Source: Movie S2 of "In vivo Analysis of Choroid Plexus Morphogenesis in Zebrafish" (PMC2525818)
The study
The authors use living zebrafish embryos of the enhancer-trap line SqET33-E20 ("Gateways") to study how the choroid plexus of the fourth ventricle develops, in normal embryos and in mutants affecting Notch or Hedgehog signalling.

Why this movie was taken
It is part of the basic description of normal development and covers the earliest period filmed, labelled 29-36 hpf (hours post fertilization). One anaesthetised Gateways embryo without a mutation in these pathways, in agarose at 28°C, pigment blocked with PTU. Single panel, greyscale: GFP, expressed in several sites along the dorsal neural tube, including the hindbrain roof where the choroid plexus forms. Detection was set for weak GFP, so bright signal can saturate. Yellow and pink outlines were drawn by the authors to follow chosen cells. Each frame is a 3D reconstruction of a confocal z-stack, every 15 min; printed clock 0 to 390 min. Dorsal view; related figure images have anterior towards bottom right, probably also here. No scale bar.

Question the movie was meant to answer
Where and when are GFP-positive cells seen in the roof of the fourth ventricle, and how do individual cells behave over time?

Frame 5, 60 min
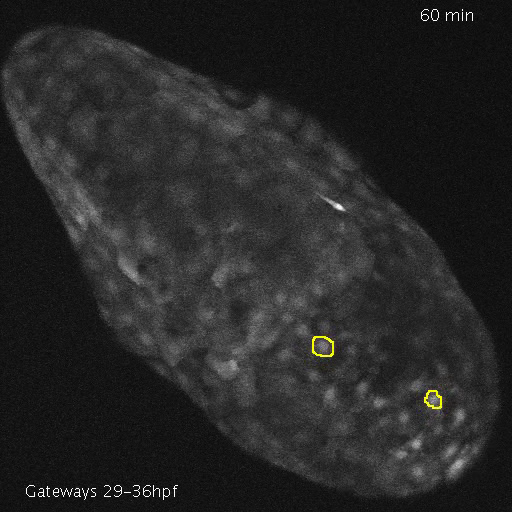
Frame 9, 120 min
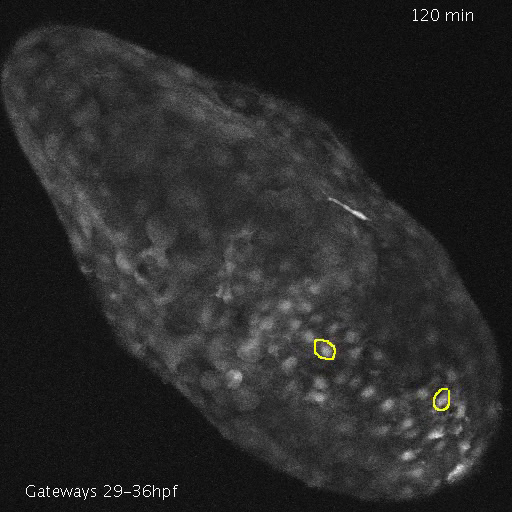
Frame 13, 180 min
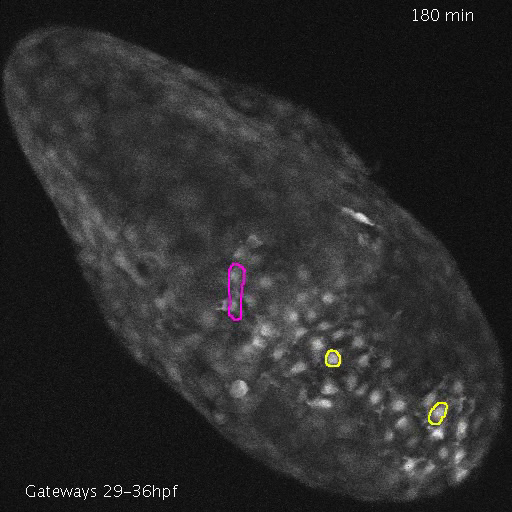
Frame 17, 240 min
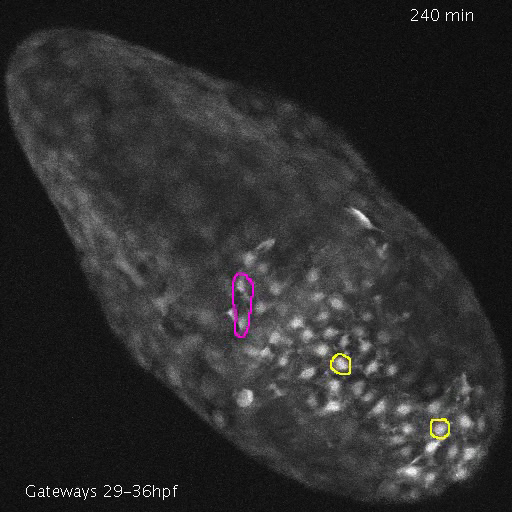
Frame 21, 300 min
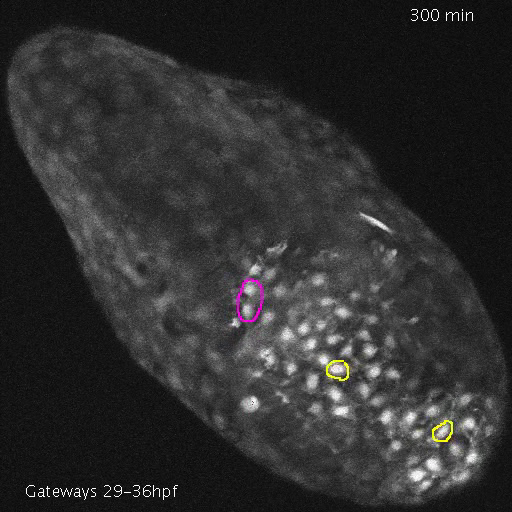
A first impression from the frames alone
Irregular cells mark the future posterior border before the field fills up to it. Seen: irregular or forked bright bodies lie well behind the rounded field by about 60-120 min. Rounded cells between them and the field become distinct by about 240 min. At 390 min the dense field still ends near these cells, with little labelled tissue behind, and both have drifted together. Inference: the limit of the reporter domain may already be set early and be occupied by a distinct border cell type, with activation filling in up to it. It could also be coincidence, or a limit of the imaged depth.

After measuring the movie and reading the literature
Rear edge lights up before the gap
In one normal fish embryo, a few irregular cells at the future rear edge of the choroid plexus sheet became visibly green up to about 100 minutes before the strip of cells just in front of them, and the dense sheet still ended near those cells when the movie stopped.

The choroid plexus of the zebrafish fourth ventricle starts as a sheet of GFP-positive cells in the hindbrain roof. The reader noticed irregular bright bodies behind that sheet early in the movie, and that the sheet later filled up to them.

Limits first: onset is seen in one normal embryo, single gap cells were not tracked, and there is no depth information. So the cause of the filling is untested.

The order itself is in the pixels. Measured from a tracked central cell, the border zone passes a contrast of 20 at 105 min and the strip just in front at 165 min. The border leads in 13 of 15 choices of strip width and angle, by 15-105 min; the two failures are at the largest rotations. The lower threshold is not trustworthy, because plain skin reaches it. A forked body resolves into the pair later outlined in pink and a spiky neighbour. From 150 to 390 min the pair stays 109-120 px from the central cell while both move far more than the skin behind. The gap therefore did not close by compaction. Behind the border there is little signal in the main strip, but 2 of 15 strips did pass threshold and a few dim bodies are visible late.

Other movies help only a little. One smu embryo shows a bright rear cap before its neighbours, but the cap may be a phagocyte and a cluster further forward also precedes the gap. One mib embryo has bright rims before the enclosed cells, with abnormal patterning. The two later wild-type movies cannot test onset.

The interpretation has two parts. An early-set limit is possible: DAPI images show GFP ending inside the roof at 36 and 48 hpf, with unlabelled roof behind. A distinct border cell type is not supported: the two pink cells round up, irregular cells occur at other edges, and one of two companions slides along the border.

The authors read the pink cells as leaving the rhombic lips for the midline and describe patrolling cells at the edge and clear front and rear limits. They do not report this order in what was read. A later study found irregular veil cells all round the roof margin that become roof cells; this is the likeliest identity of some of these cells, by inference. What is left as new is small: the order of reporter onset at the rear edge in one normal embryo. A constitutive nuclear label from 24 hpf with a rhombomere marker would separate brightening in place from recruitment.

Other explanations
1. Recruitment, the authors' reading (about 30%): pink cells emerge from the rhombic lips and delaminate towards the midline. For: early blurred, forked look; the pair comes together late; about 7 deg rotation relative to yellow. Against: no net approach to the central yellow cell over 240 min, though movement across the axis would hardly change that distance. Gap cells could also have moved in; not tracked.

2. Motile 'patrolling' cells happen to lie near the edge (about 10%). For: authors mark such cells in S3; 1 of 2 companions slides; stellate cells lie over the lip in Fig S3B. Against: the pink pair and 1 of 2 companions stay fixed to the sheet.

3. Depth or detection (about 10%): border cells may be shallower or come into focus first. For: blurred to sharp change at frames 3-10; no z data. Against: a similar order in 1 smu embryo. DAPI images argue against depth as the cause of the final rear edge but do not test the lead time.

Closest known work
PMC6395062 (opened; eLife 2019), nearest: irregular 'veil cells' form a one-cell-wide gdf6a-positive transition zone around the hindbrain roof and feed it by transformation (mostly at the lower rhombic lip) and division. Same: irregular cells at the roof edge in live zebrafish from about 22 hpf, becoming roof cells. Differs: no choroid plexus reporter and no onset order in the passages read; the veil zone edges the whole roof, whereas the GFP field stops within it. Left as new: only the order of reporter onset at the rear edge, in one normal embryo.
PMC2528000 (passages opened): Et(Mn16) choroid plexus cells migrate in and are regarded as a separate subset from Gateways. No posterior-first border in the passages read.
PMC4226144 (passages opened): choroid plexus cells come from outer rhombomeres and anteriorly from the developing spinal cord, brightening as they coalesce. Same: posterior contribution, rising GFP. Differs: described as migration.
PMC3335071 (search result only, not opened): Gdf7 lineage to choroid plexus in mouse.

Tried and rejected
Compaction of the gap: rejected, spacing unchanged. Border as the end of the ventricle: not favoured, DAPI shows unlabelled roof behind. Special shape class at the rear: not supported. Reversed orientation of the movie, considered because S3 is brightest at upper left: rejected by the Fig 5 legend and axis arrows in Fig S3. Peak counts per bin were too noisy, and threshold 15 lies within skin background. S3 as a test of later overrun: inconclusive and possibly contrary, since its posterior end is at the edge of the imaged surface and a few dim round cells appear beyond the bright mass late. S4 shows a labelled midline streak behind the field after 48 hpf, probably the spinal roof plate; this also limits any claim that nothing is labelled behind.

